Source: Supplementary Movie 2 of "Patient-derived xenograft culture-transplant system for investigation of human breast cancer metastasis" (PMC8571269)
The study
The authors work with human breast tumours that are propagated in mice (patient-derived xenografts, PDX). They test ways of keeping the tumour cells in 3D culture so that they can be engineered and transplanted back into mice to study metastasis.

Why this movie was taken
It is part of the basic description of one culture condition, called MAT-E. Cells of the PDX model HCI010 (basal-like; negative for ER, PR and Her2) were dissociated from tumours into single cells and plated in a 1:1 mix of matrigel and EpiCult medium, with EpiCult medium on top. No drug treatment or fluorescent marker is mentioned; the frames look like greyscale transmitted light, in a single panel. Time-lapse imaging was done at day 7 after seeding and covers 48 hours; the frame interval is not given. The supplement gives a 100 µm scale bar, but no bar or clock is visible in the first and last frames. Movies 1-3 share one description, so how this one differs from the other two is not stated.

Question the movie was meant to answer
What do the cells in this culture do over two days, and with what kinetics?

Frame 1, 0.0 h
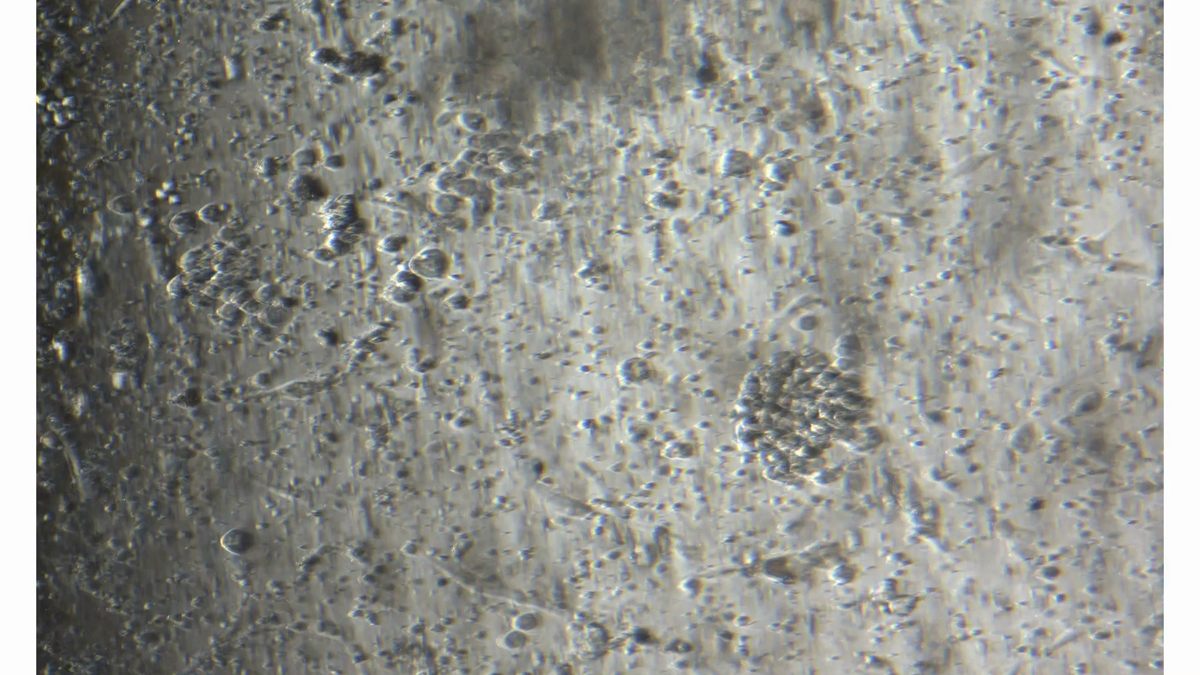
Human basal-like breast cancer cells, lacking ER, PR and Her2, are living here in a soft gel of matrigel and EpiCult. Matrigel supplies laminin and collagen IV, which cells grip through integrins, while the medium supplies growth signals. In other 3D cultures, carcinoma cells in such a gel can divide into clonal colonies, hold together through cadherin junctions, or crawl through the matrix and merge; the movie will test which of these occurs over two days, and how fast.

Seven days after plating as single cells, the population is already mixed. Some cells have built multicellular colonies: one is a dense, grape-like mass of dozens of rounded cells with individually bulging outlines and no visible lumen, suggesting limited epithelial polarity. Others form looser groups or remain as single round cells, which may be quiescent, dying or simply slow to divide. A few thin, stretched cells lie between them, one arching beside a round cell just outside the dense colony; these could be migrating tumour cells or mouse stromal cells carried over from the xenograft, and without a marker I cannot tell. The many smaller bodies are probably debris and dead cells from dissociation. One frame cannot show whether the colonies arose by division or aggregation.

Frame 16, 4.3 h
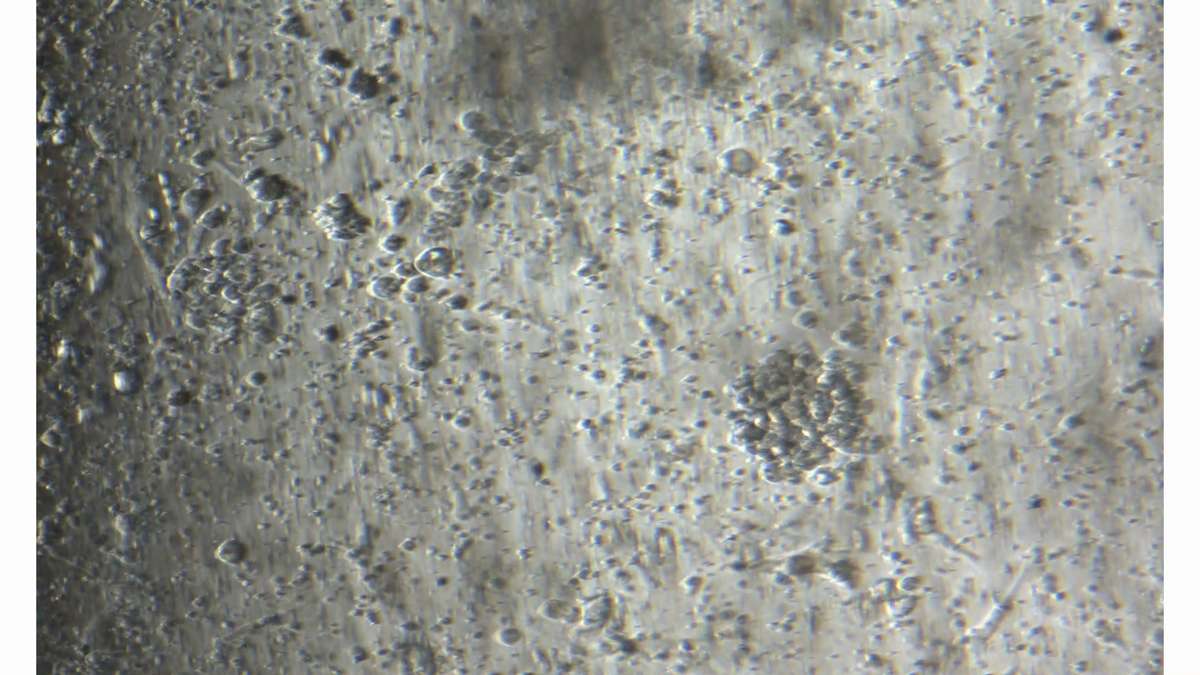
Over these four hours, crawling reshapes the culture more than growth does. The thin cells are clearly motile: the long one below the loose colony has left its position within about half an hour, the arched one beside the dense colony is gone by the end, and others appear around the loose colony. Their rapid shape changes suggest actomyosin-driven protrusion and retraction, though some may simply leave the focal plane. Whether they are tumour or mouse stromal cells remains open.

The small clumps also reorganise. One ragged clump rounds up early and stays compact, consistent with cell-cell adhesion and cortical tension. Its darker neighbour holds still for about two hours, then shifts toward the loose colony by one or two cell widths while a thin cell touches it; traction by that cell is possible, but so is the clump's own crawling. Near the top of the field, two other dark clumps that touch at the start move apart by about 4 h, so contacts between groups can be given up.

The large dense colony stays anchored without obvious enlargement, although its cells change arrangement. I see no clear division or colony fusion.

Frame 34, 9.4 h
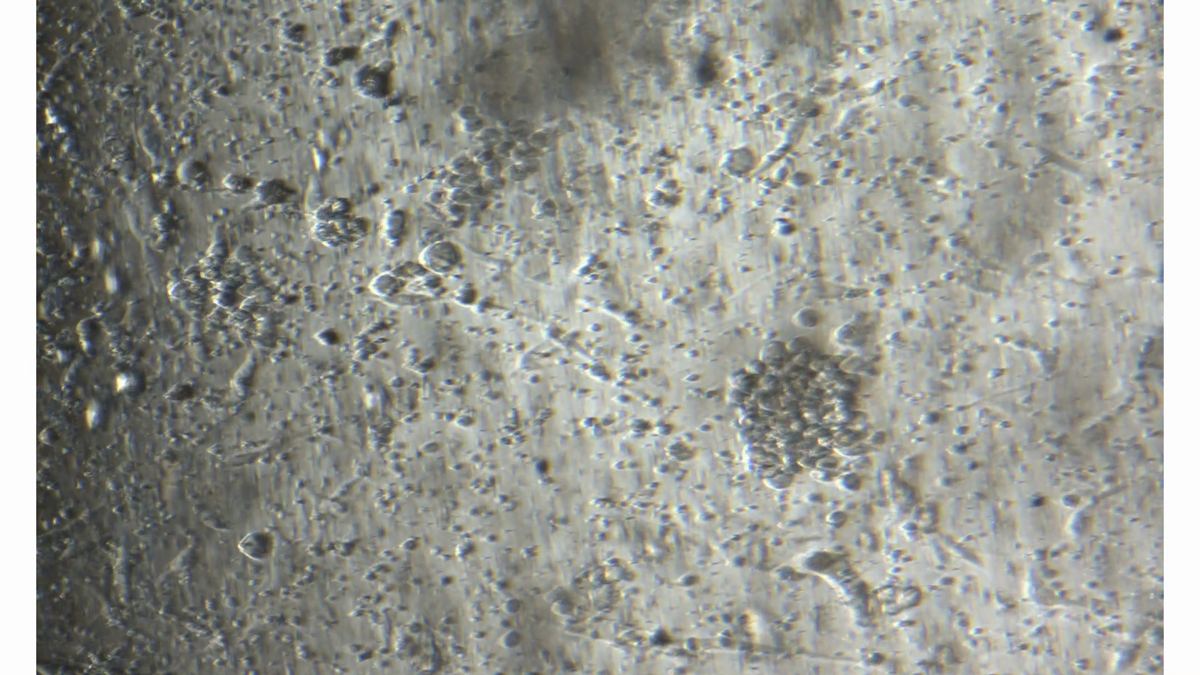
Two behaviours now coexist: thin cells crawl through the gel while small clumps tighten by cohesion. Beside the dense colony, a spindle lengthens until about 5.4 h, then crawls away along its own axis, covering several cell widths in under an hour and leaving the area by about 6.5 h, as expected if it extends, grips matrix and pulls its rear along. A second spindle shows up farther out at about 9 h at a different angle and need not be the same cell. Another, below that colony, keeps its body in place but stretches a thick curved process toward the neighbouring cell group. A spindle also appears beside a previously isolated round body.

That kind of round body is not inert: one in the open gel stays put until about 7 h, then moves roughly its own width and becomes teardrop-shaped, so it is probably alive and starting to polarise. It is clearly larger than the cells of the dense colony, so it may be one big cell or a small compact group. Two ragged clumps near the loose colony become rounder, probably through cadherin adhesion and cortical contraction, while the loose colony's cells keep reshuffling.

The dense colony stays anchored while its surface cells rearrange, and its outline is slightly larger than at the start. I still see no definite division or colony fusion.

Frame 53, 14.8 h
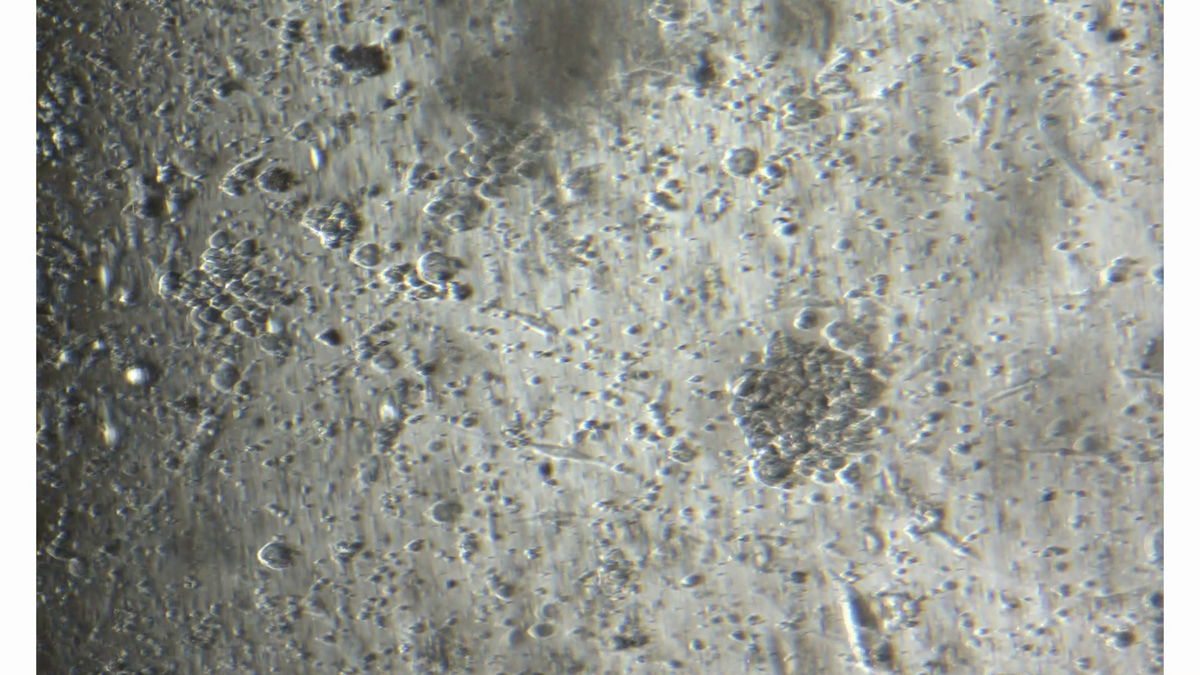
The loosely joined tumour cells are tightening while spindle cells keep crawling past them. Near the top of the field the two dark clumps that had parted come together again: the larger moves toward the smaller and they touch by about 11.5 h, but a notch still marks the border at 14.8 h. They adhere, probably through cadherin contacts, without merging into one body. Dark clusters in other xenograft cultures in basement-membrane gel have proved to be mouse cells (PMC8933543), so even their species is uncertain.

Just above the dense colony, a small cell that has been single and round turns two-lobed at about 10.5 h, looks single again from about 12.2 to 14.5 h, and shows two lobes again at 14.8 h. This is the first plausible division, with the daughters turning so that one hides the other; a pair of cells rotating in the gel would look the same.

The loose colony's cells become more closely packed and sharply outlined, although some of that may be focus. Below the dense colony, the cell with the curved process keeps its body in place until about 11 h, then straightens and moves along the process, consistent with extension, grip and rear retraction.

The dense colony is growing: it bulges outward, its cell boundaries blur, and its outline covers about 30% more area than at 0 h.

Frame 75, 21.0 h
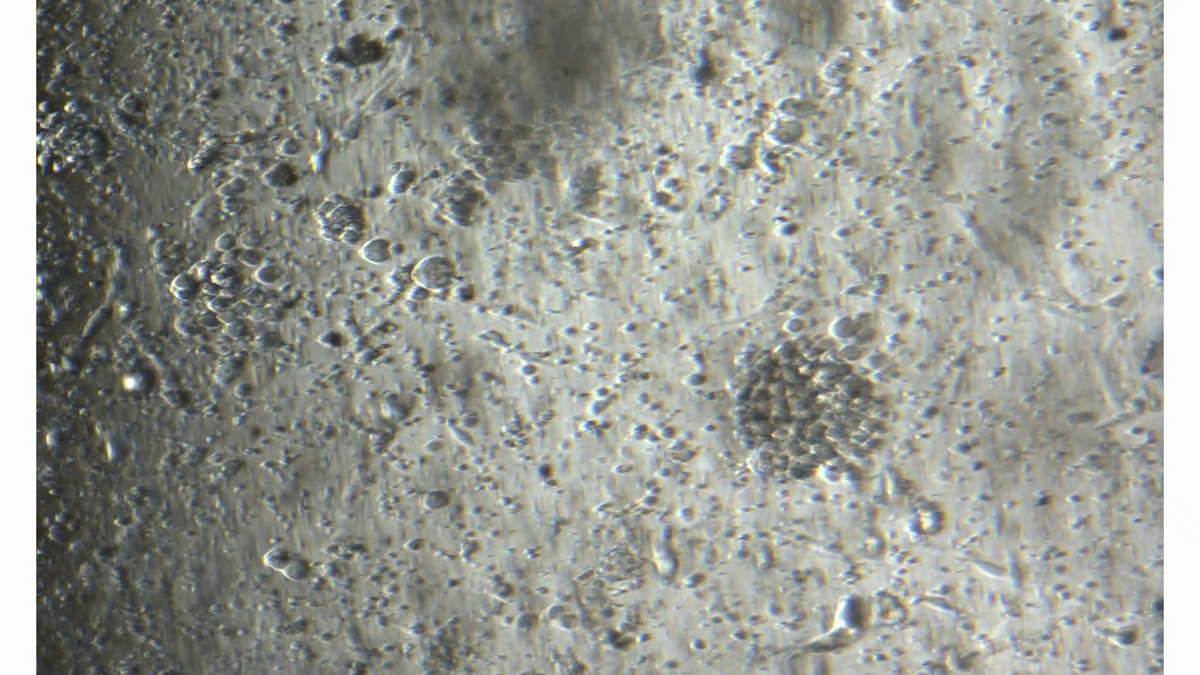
The cells are still migrating and regrouping, but division now has a good candidate. The two-lobed cell just above the dense colony resolves into two rounded bodies touching at about 15 to 16 h and separated by about 18 h; both are still round and apart at 21 h and each is no larger than the parent. Cytokinesis is the simplest reading, although a pair that was stuck together from the start would come apart in the same way.

In the open gel below the loose colony, a larger body stays single and round until 20.7 h, then appears as two touching lobes at 21 h. A second division fits this abrupt change, but so does a small clump becoming two-lobed.

The loose colony gains a small group at its outer edge by 16 to 17 h, then loosens into more distinctly rounded cells, supporting reversible adhesion. Another multicellular cluster appears nearby by 19 h, too quickly to be growth; it probably moved into view or focus.

Below the dense colony, a long spindle shortens within about an hour, then extends a process in a new direction, suggesting that its cytoskeleton has repolarised.

The dense colony becomes rounder, with clearer cell outlines, and keeps enlarging: its area is now about 40% above that at 0 h, as expected if its cells are dividing, though flattening or recruitment could add.

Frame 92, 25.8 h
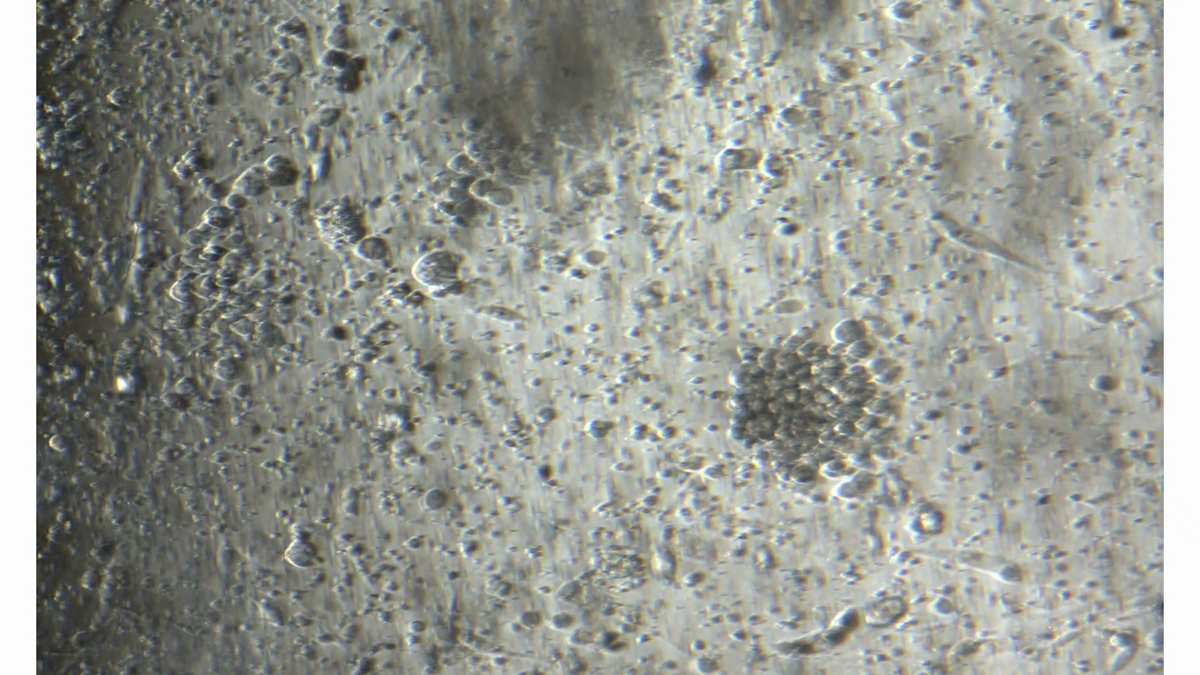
The tumour cells are now linking separate groups through chains of cells. From about 23 h a stretched cell spans the gap between the loose colony and the dark round clump beyond it; by 25.8 h several rounded cells line that path and the colony has lengthened toward the clump. Cells probably crawl out while keeping contact with their neighbours, perhaps along the spindle or the matrix it has pulled taut, though focus changes may add to the effect. In other 3D breast cancer cultures, activated fibroblasts act as scaffolds on which tumour cells gather (PMC6590889); whether this spindle is such a cell is unknown.

Spindle cells remain fast: one beside the loose colony appears by 22.7 h, holds a diagonal for over an hour, then realigns by 25.8 h.

The dense colony stays anchored, but rounded cells stand out more at its open edge, suggesting weaker cohesion there.

The two division candidates now differ. The pair above the dense colony stays apart: one cell elongates in the gel, the other settles at the colony's edge, as independent daughters might. The two lobes in the open gel draw back into one rounded body by about 21.9 h and stay so, which excludes a completed division; a failed cytokinesis or a small clump pulling apart and re-cohering would fit.

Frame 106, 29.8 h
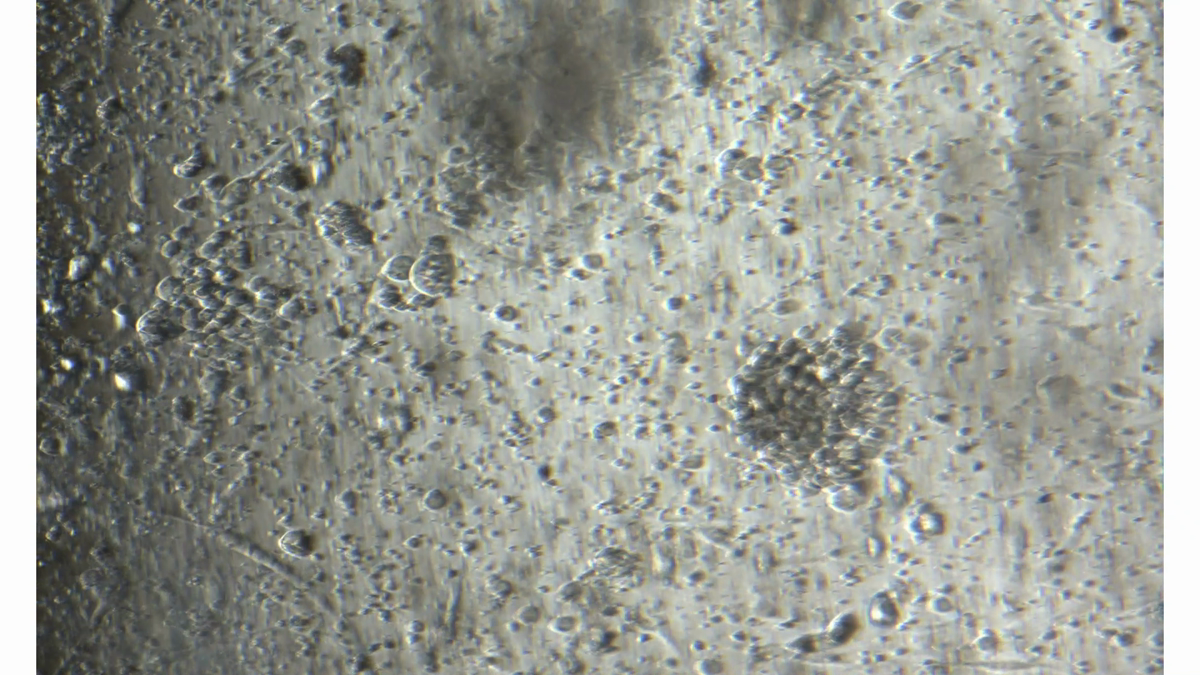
The tumour cells' links prove temporary: the chain to the dark round clump breaks while the loose colony regroups. By about 27.8 h the colony's cells have drawn away from the clump and bunched into a more sharply outlined mass, probably as cohesion and contraction overcome the bridge. The broad cell left beside the clump, drawn out until about 29 h, pulls in its ends and is an oval at 29.3 h, so it can give up a stretched form in well under half an hour. At 29.8 h a thin spindle crosses over it while the oval is still there, so these are two cells.

A rounded body seems to change partners. It sits against the ragged clump until about 29.5 h; by 29.8 h that place is empty and a similar body presses against the large smooth clump about one body width away. Rapid detachment and re-adhesion is the likely explanation. It is about twice as wide as a cell of the dense colony, so it may itself be a compact few-cell group.

The dense colony's open edge has fewer protruding cells, so the weaker cohesion I suggested there was not sustained, although focus contributes. Spindles still come and go within an hour, and I see no clear division.

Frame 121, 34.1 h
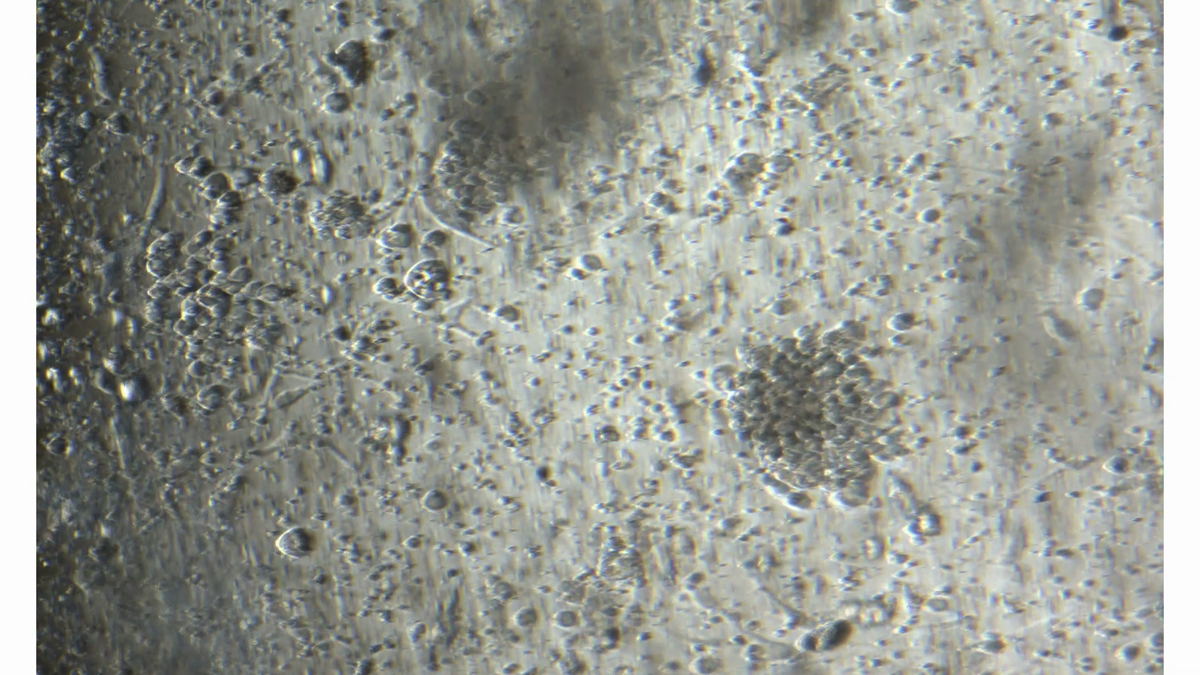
The cells switch between crawling and rounding within hours, while the groups keep changing contacts. To the right of the dense colony, two spindle cells draw close by about 32.7 h, apparently pass each other and separate. One is round by 34.1 h, while the other stays pointed, so spindle shape looks like a reversible migratory state. The rounded cell could be losing its matrix grip, preparing for mitosis or dying; no division follows yet.

The round body that had joined the large smooth clump leaves it again by about 31.8 h and moves back toward the ragged clump, so that contact lasted only about two hours. The smooth clump itself holds together: its outline stays unbroken, as cohesion and cortical tension would keep it, while bright pockets grow inside. These could be fluid spaces opening between its cells or only light bent by the curved surface. A short row of rounded cells again reaches from the loose colony toward the dark round clump, so bridging may recur. The long spindle low in the gel vanishes after 32.7 h as others appear below the loose colony, by migration or focus.

The dense colony widens only a little in these hours, though its area is now about half as large again as at 0 h. A crescent-shaped cell hugs its lower edge.

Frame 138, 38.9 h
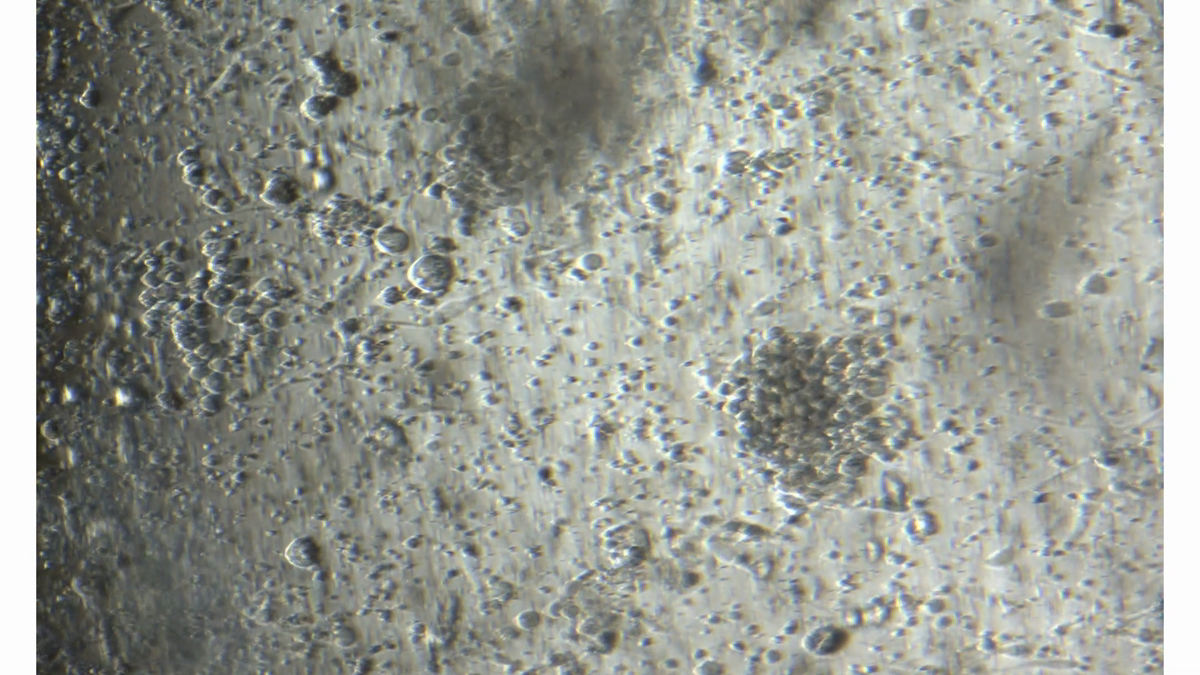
The small groups keep trading contacts, while the dense colony frays at its open edge. The round body that left the large smooth clump reaches the ragged clump by about 37.5 h and now lies between the two. The smooth clump keeps its rounded outline and loses its bright inner pockets by 38.9 h, so if these were fluid spaces they have closed. At the top, a nearby rounded cell also comes to touch the dark clump by about 36 h, so contacts still form without division.

Of the two cells right of the dense colony, the pointed one has rounded too, by about 36 h. Both remain smooth and undivided for some three hours, which makes mitotic rounding less likely than a migratory pause. Most spindles around the loose colony are gone, through rounding, migration or focus.

The dense colony keeps its packed core and continues to enlarge slowly, but its open-side cells separate. On the opposite flank a thin cell curves along the margin from about 35 to 36.5 h, following the surface rather than leaving it. Local loosening is likely; escape is not shown.

